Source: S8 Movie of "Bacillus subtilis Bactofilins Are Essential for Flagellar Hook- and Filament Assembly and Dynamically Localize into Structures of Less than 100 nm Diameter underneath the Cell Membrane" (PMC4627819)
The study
The authors ask what two bactofilins, members of a widely conserved bacterial protein family, do in the rod-shaped bacterium B. subtilis. They use gene deletion, motility assays, fluorescent fusions, live and super-resolution microscopy, and purified proteins.

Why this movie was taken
It is part of the description of where BacE is in living cells over time. Cells carry BacE with YFP at its N-terminus, under a xylose-inducible promoter; the matching figure names strain JEA102, with the fusion at the original gene locus, in late exponential growth. Grey shows YFP fluorescence (515 nm laser excitation). Coloured lines are tracks of individual fluorescent signals, made with the ImageJ plugin MTrackJ and drawn over the image; each colour is a different signal. Single panel. The matching figure describes a stream at 0.2 s intervals, 48 frames; this file has 51, so exact timing is unsure. No clock or scale bar is visible in the frames seen.

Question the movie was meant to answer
How do the positions of individual YFP-BacE signals behave over time within the cell?

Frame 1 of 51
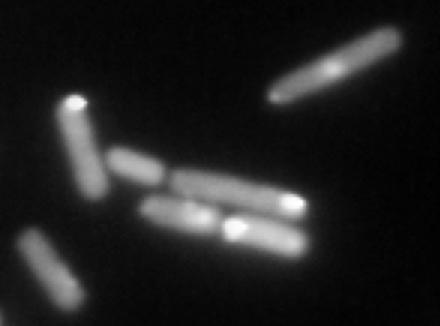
The cells here are growing *B. subtilis* rods making YFP-tagged BacE, a bactofilin. Bactofilins are small cytoskeletal proteins built around a rigid β-helical core, and in other bacteria they polymerise without ATP or GTP into filaments or sheets that often act as local scaffolds, for example at the stalked pole of *Caulobacter* (PMC12448750). The recording asks whether BacE assemblies in *B. subtilis* stay anchored or move within the cell. At roughly 0.2 s per frame it covers only about 10 s, too short for growth or division, so any displacement should reflect the assemblies themselves.

At the start, BacE is split between two pools. A diffuse signal fills every rod, probably subunits or small complexes free in the cytoplasm. On top of it, several cells hold dense clusters: three have one intense focus at or near a pole, a fourth has a weaker one near the end facing its neighbour, and the isolated rod has one close to midcell plus a faint one at its tapered pole. Fainter still are a patch on one flank of the lone lower cell and a diffuse brightening at the far pole of the brightest paired cell. The short cell shows no distinct focus. Position alone cannot separate specific polar anchoring from large assemblies being excluded by the nucleoid, and xylose-driven expression may influence cluster size. No tracks are drawn yet, so mobility is still open.

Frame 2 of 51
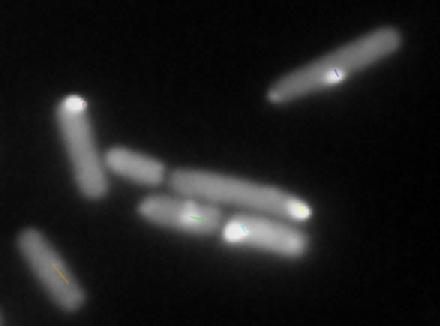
Several BacE assemblies move within a single frame interval while the cells stay put, so these clusters are not all fixed to one site. In the isolated rod, the midcell focus shifts to one flank and looks brighter and more compact, which could mean it moved into better focus rather than gained subunits. The weaker cluster in the paired cell moves about half a cell width away from the end facing its neighbour, and the long cell's polar focus shifts closer to its tip. The bright clusters in the other two cells barely move and keep their polar positions.

Judging by cell width, the larger steps are a few tenths of a micrometre. If the interval is about 0.2 s, that is far faster than the roughly 40 nm/s measured for MreB filaments in this species (PMC7468405). Diffusion is plausible, but one step cannot show it. In the lone lower cell, the faint flank patch is no longer distinct, and the track drawn there leads toward midcell, as if a dim assembly were moving too fast to form a sharp image.

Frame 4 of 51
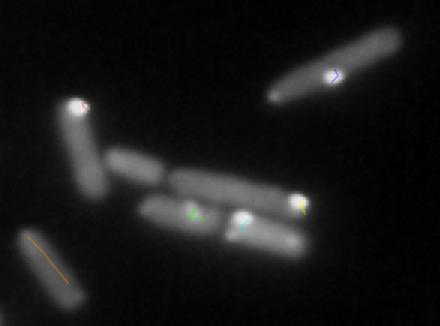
BacE assemblies at the poles are also mobile, but over this interval they wander within the polar region rather than leaving it. In the paired cell with the brightest signal, the cluster spreads across the end facing its neighbour, then becomes compact on the opposite flank, leaving a weaker signal at the original corner. One assembly could have slid across the pole leaving a remnant, or two unresolved assemblies could have separated. The long cell's focus likewise shifts from its tip to one flank, which weakens any reading of rigid polar anchoring. Loose membrane attachment or confinement between nucleoid and pole would both fit.

The neighbouring cell's weaker cluster moves to a flank and then blurs, perhaps leaving focus. The isolated rod's flank focus only jitters, and its faint polar focus stays put. In the lone lower cell, the track runs steadily almost to a pole. Along it there is at most a blurred brightening that reaches that pole, so if one dim assembly made the trip it covered most of the cell's length in about three frames. One straight run is too little to show directed transport.

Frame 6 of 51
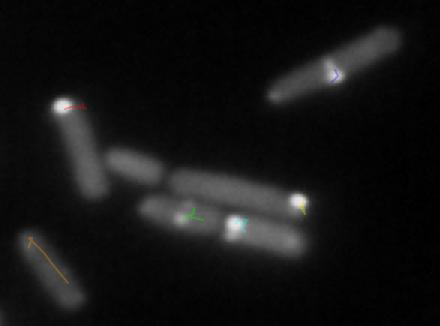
BacE assemblies keep crossing the cell width quickly, now also in the upright cell, whose polar cluster had barely moved before. That cluster broadens across the cell end, then becomes compact at the opposite corner without leaving the pole, so confinement to a polar zone fits better than fixation to one point. In the neighbouring pair, the brightest cluster drifts back toward the cell end, closer to its weaker companion, while the other cell's weak cluster blurs and then sharpens near the opposite flank.

The isolated rod's midcell focus stays compact at first, then suddenly spans the cell width as a wedge. A cluster moving during the exposure could produce this smear, as could a stretched or splitting assembly. The long cell's focus hardly moves, so mobility differs between assemblies or moments. In the lone lower cell, a faint focus now becomes visible at the pole the track had reached, then dims as the track turns. A dim but real assembly therefore probably made that trip, and its turn at the pole favours diffusion inside the cell over sustained transport. The diffuse signal dims, probably from bleaching rather than recruitment into clusters.

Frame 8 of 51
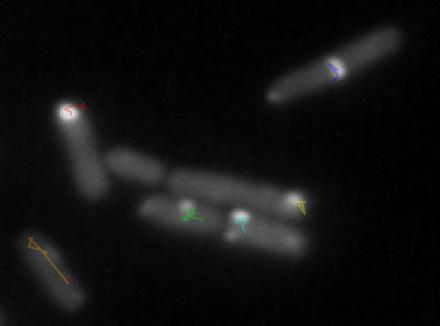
BacE assemblies keep moving back and forth over short distances, as expected for confined diffusion. In the isolated rod, the wedge resolves into one compact focus on the opposite flank, then shifts back toward the cell axis. This supports motion during the exposure over lasting splitting. The cluster crosses the cell width but hardly moves lengthwise, perhaps because it sits in a gap between nucleoids, though DNA is not labelled here.

In the paired cell, the brightest cluster elongates and then slides along its flank away from the cell end, while the weaker companion stays at the corner. The two now look like separate assemblies with different mobility. The neighbour's weaker cluster jumps to its other flank.

The upright cell's cluster returns from the corner toward the middle of the pole. The long cell's focus moves slightly inward, dimming and broadening, which could be movement out of focus rather than disassembly. The lone lower cell's track reverses away from the pole, further weakening directed transport.

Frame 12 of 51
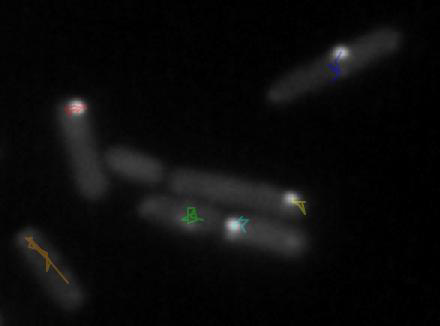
BacE assemblies differ in how far they roam, and the faint one in the lone lower cell again goes furthest. A faint focus becomes visible partway along the cell, and then signal brightens again at the same pole, a step of about one and a half cell widths within about two frames. Having now gone to the pole, away and back, it fits diffusion, and a smaller particle would be expected to travel faster. Two dim assemblies seen at different moments remain possible.

The brighter clusters stay more restricted. The upright cell's cluster recrosses its pole without leaving it. The isolated rod's cluster crosses to the opposite flank but also shifts about half a cell width lengthwise, which weakens the idea of a narrow midcell gap holding it.

In the paired cell, the brightest cluster returns to the cell end and overlaps its companion. They may have fused or may simply be unresolved. The long cell's focus sharpens again, favouring defocus over disassembly earlier. The neighbour's weak cluster fades into blur, through defocus or bleaching.

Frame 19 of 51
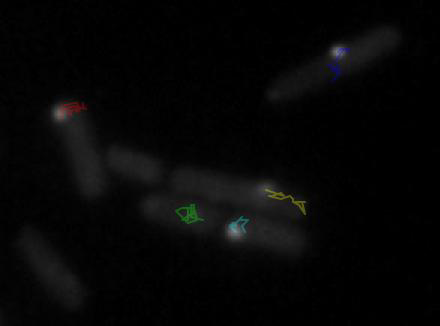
BacE assemblies can leave a pole: the long cell's cluster moves about a cell width inward along one flank, steps back, then moves inward again. The reversal fits diffusion better than transport, and the exit shows that polar confinement is not absolute for this assembly. It also dims and blurs, from defocus, bleaching or loss of subunits.

The upright cell's cluster lingers at the pole tip, then moves round to one corner. There it briefly looks double along the flank before becoming a single spot again, so motion during the exposure is likelier than fission. The isolated rod's cluster only makes a short trip along its flank and back, while the brightest cluster in the pair shifts across its cell end.

The lone lower cell's track stops and its focus is lost. The neighbour's weak cluster reappears on a flank, then fades. With the cytoplasmic pool dimming too, bleaching probably contributes, so neither loss demonstrates disassembly.

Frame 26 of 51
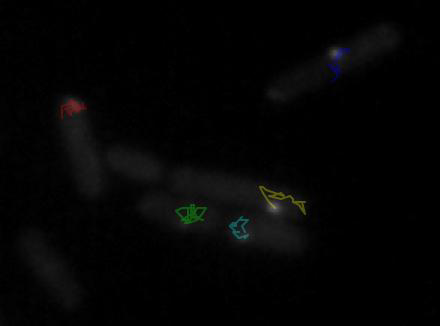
The long cell's BacE cluster survives its exit from the pole. It first reaches its farthest inward position on one flank, then crosses to the opposite flank over about three frames, coming back about three quarters of a cell width toward its original pole. There it is compact again, so defocus explains its earlier blurring better than disassembly. The crossing could run through the cytoplasm or around the membrane, which this projection cannot distinguish. A short run in one direction is still compatible with diffusion.

The other assemblies remain more local. The upright cell's cluster returns from the corner to the pole tip and lingers while dimming, and the isolated rod's cluster jitters on its flank. The neighbour's weak cluster reappears near the end facing the brightest cell, on one flank, then shows faintly on the opposite flank and back on the first. Its earlier fading was therefore not complete loss, and it still roams as widely as the brighter ones.

The pair's brightest cluster holds its flank, then shifts about half a cell width from the end and fades to a faint blur within about two frames. The cytoplasmic signal dims far less, so gradual bleaching alone is unlikely; movement out of focus is probable, but dispersal remains possible.

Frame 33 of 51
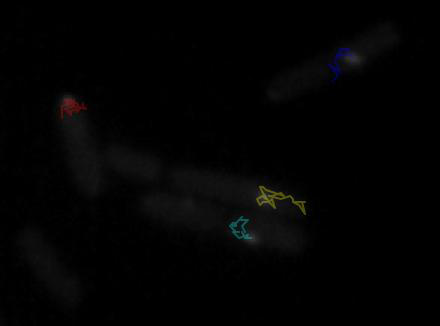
The pair's brightest BacE cluster was not lost: it stays faint for a few frames, then sharpens on the flank slightly farther from the cell end. Recovery at nearly the same place makes lasting dispersal unlikely and supports movement in depth, perhaps around the curved cell periphery, though brief loosening and reassembly cannot be excluded.

The long cell's cluster keeps roaming away from its pole. It blurs back toward the cell axis, returns faintly to its flank, moves inward, then recrosses toward the first flank, ending dim. These reversals weaken any idea that its earlier crossing was directed transport.

The isolated rod's cluster hovers on its flank, then moves about half a cell width both lengthwise and across, reaching the cell axis, where it looks elongated, probably from motion during the exposure. Restriction to a midcell gap now looks still less likely. By contrast, the upright cell's cluster only shifts around its pole tip. The neighbour's track ends with no clear focus, so the fate of that weak assembly is unknown.

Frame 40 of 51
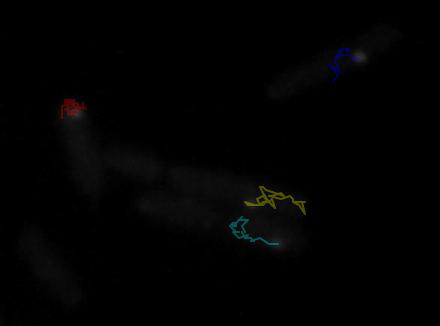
The pair's brightest BacE cluster now leaves the cell-end region it had occupied since the start. It barely moves at first, then advances about a cell width along one flank in uneven steps, with the largest within about two frames and then a pause. It shows no clear reversal here, so this stretch alone could look directed. Its earlier back-and-forth, the irregular pace and similar runs by other assemblies still make diffusion likelier, perhaps along the cell periphery. The excursion also shows that long residence near an end need not mean stable anchoring.

The long cell's cluster sharpens on its flank, then shifts about half a cell width farther inward and becomes barely visible.

The upright cell's cluster crosses from one side of its pole toward the other and also slips about half a cell width inward from the tip, still within the polar zone it has explored before. The neighbour's outer pole briefly shows a faint focus, which may be its lost weak assembly. The isolated rod's cluster becomes compact again and jitters near the axis, away from midcell, so its elongated shape was transient. Whole cells keep dimming, consistent with bleaching, so the fainter clusters are not evidence of disassembly.

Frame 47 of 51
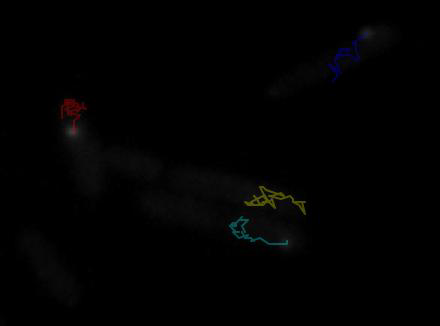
The upright cell's BacE cluster finally leaves the pole. It slips off its corner, crosses toward the opposite flank and moves about three quarters of a cell width inward, then holds that position for the last three frames. It also sharpens and brightens relative to the bleaching cell, most simply by moving into focus. After its long confinement, this exit argues against a permanent polar anchor, though temporary binding or crowding near the pole could still slow its escape. Its lengthwise motion up to the stop does not clearly reverse, so this stretch alone cannot rule out a directed run.

The isolated rod's cluster crosses to the other flank, pauses, then advances toward the nearer pole, the stop-and-go pattern expected of diffusion. The pair's brightest cluster moves about half a cell width farther, to near the far end of its cell, and then lingers faintly, so its run was not sustained. Its neighbour's outer pole again shows a faint focus for a few frames, which edges inward and is lost, perhaps the weak assembly lost earlier or another one entering focus. The long cell's cluster remains barely visible, so its fate is unclear.

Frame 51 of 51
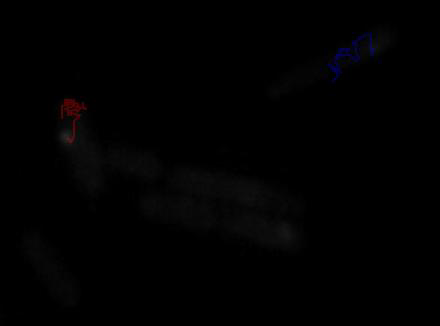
BacE assemblies are still moving as the recording ends, and the bright ones show no sign of settling at a fixed site. The upright cell's cluster moves just under half a cell width farther inward while reaching its outer flank, then steps partly back toward the pole. The isolated rod's cluster stops advancing, crosses to the opposite flank over about two frames, slightly back from the pole, then loses its distinct focus. This sudden loss fits movement in depth better than gradual bleaching, but its fate is unknown.

The pair's brightest cluster lingers near the far end of its cell, so it has travelled most of the cell's length. Faint signal persists in the long cell near its cluster's last inward range, suggesting that assembly may survive although its track has ended. The isolated rod's faint polar signal is an exception: it has kept its place all along, so not every BacE signal roams.

Overall, reversals, pauses and uneven steps, with successive steps showing no consistent direction, favour diffusion with temporary residence near poles or flanks over permanent anchoring or steady transport. This movie cannot identify what slows the assemblies, or whether they move along the membrane.

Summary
In these *B. subtilis* rods, BacE is divided between a diffuse pool, probably cytoplasmic subunits or small complexes, and usually one or two visible clusters per cell. The clusters probably contain many subunits, since bactofilins elsewhere self-assemble without nucleotide (PMC12448750). Times assume 0.2 s per frame. At the start (frame 1), bright clusters lie near poles or midcell. Within about 1 s (frame 6), several have crossed much of the cell width while the cells stay still, and a dim signal in the lone lower cell appears to have run most of that cell's length. By about 3.6 s (frame 19), the long cell's cluster has left its pole and is wandering along the cell, reversing and recrossing. The brightest cluster in the pair stays within about a cell width of one end until about 6.4 s (frame 33), then reaches the far end by about 8.2 s (frame 42) and lingers there. The upright cell's cluster leaves its polar zone between frames 40 and 45. The isolated rod's faint polar signal hardly moves throughout. Cytoplasmic signal falls by more than 90%, largely through bleaching, so cluster fading does not demonstrate disassembly.

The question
The bright YFP-BacE assemblies are mobile and change position within fractions of a second, but they can linger near a pole or flank. Frames 1–6 show rapid local movement, frames 12–19 the long cell's exit from its pole, frames 33–42 the pair's long excursion, and frames 40–51 the upright cell's late exit. Taking a cell as about 0.9 µm wide, typical steps of the four brightest clusters are about 0.15 µm per frame, roughly 0.05–0.1 µm²/s. Their successive steps are essentially uncorrelated and mean squared displacement grows roughly in proportion to time over the first second or so, as expected for diffusion within the cell rather than fixed anchoring or steady transport. The upright cell's final inward run is the most persistent stretch, so a directed episode there cannot be excluded from one track. Mobile BacE agrees with a later account, which describes BacE assemblies as few, membrane-located and highly mobile, and BacF as relatively static (PMC9103452). The movie answers clearly that most positions are dynamic, but only partly how: few assemblies were followed, some left focus, timing and scale are uncertain, and one projection cannot separate membrane-bound from cytoplasmic movement. It does not test what drives or restrains them.

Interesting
1. The upright cell's cluster stays at its pole for about 8 s, then leaves. Weak polar binding or nucleoid crowding could delay escape, though chance is possible. In *E. coli*, diffusing protein aggregates are held at poles by nucleoid crowding alone (PMC3636022). Confidence is moderate for the behaviour, low for the cause. Many longer tracks with labelled DNA, compared with cells whose nucleoids are compacted or absent, would test crowding.

2. Clusters are often compact on flanks and repeatedly fade and return, as the pair's does between frames 26 and 33. They may move around the cell periphery, perhaps loosely bound to the membrane. Confidence from this movie is low, because projection and focus could mimic this. Three-dimensional tracking with a membrane dye, plus mutation of candidate membrane-binding residues, would test it.

3. Cells differ in clustering: the short cell shows only diffuse signal, while most others hold one dominant cluster. Assembly may be limited by nucleation, or clusters may be inherited unequally at division. Confidence is low with so few cells and induced expression. Xylose titration, native-level expression and lineage imaging would distinguish these.

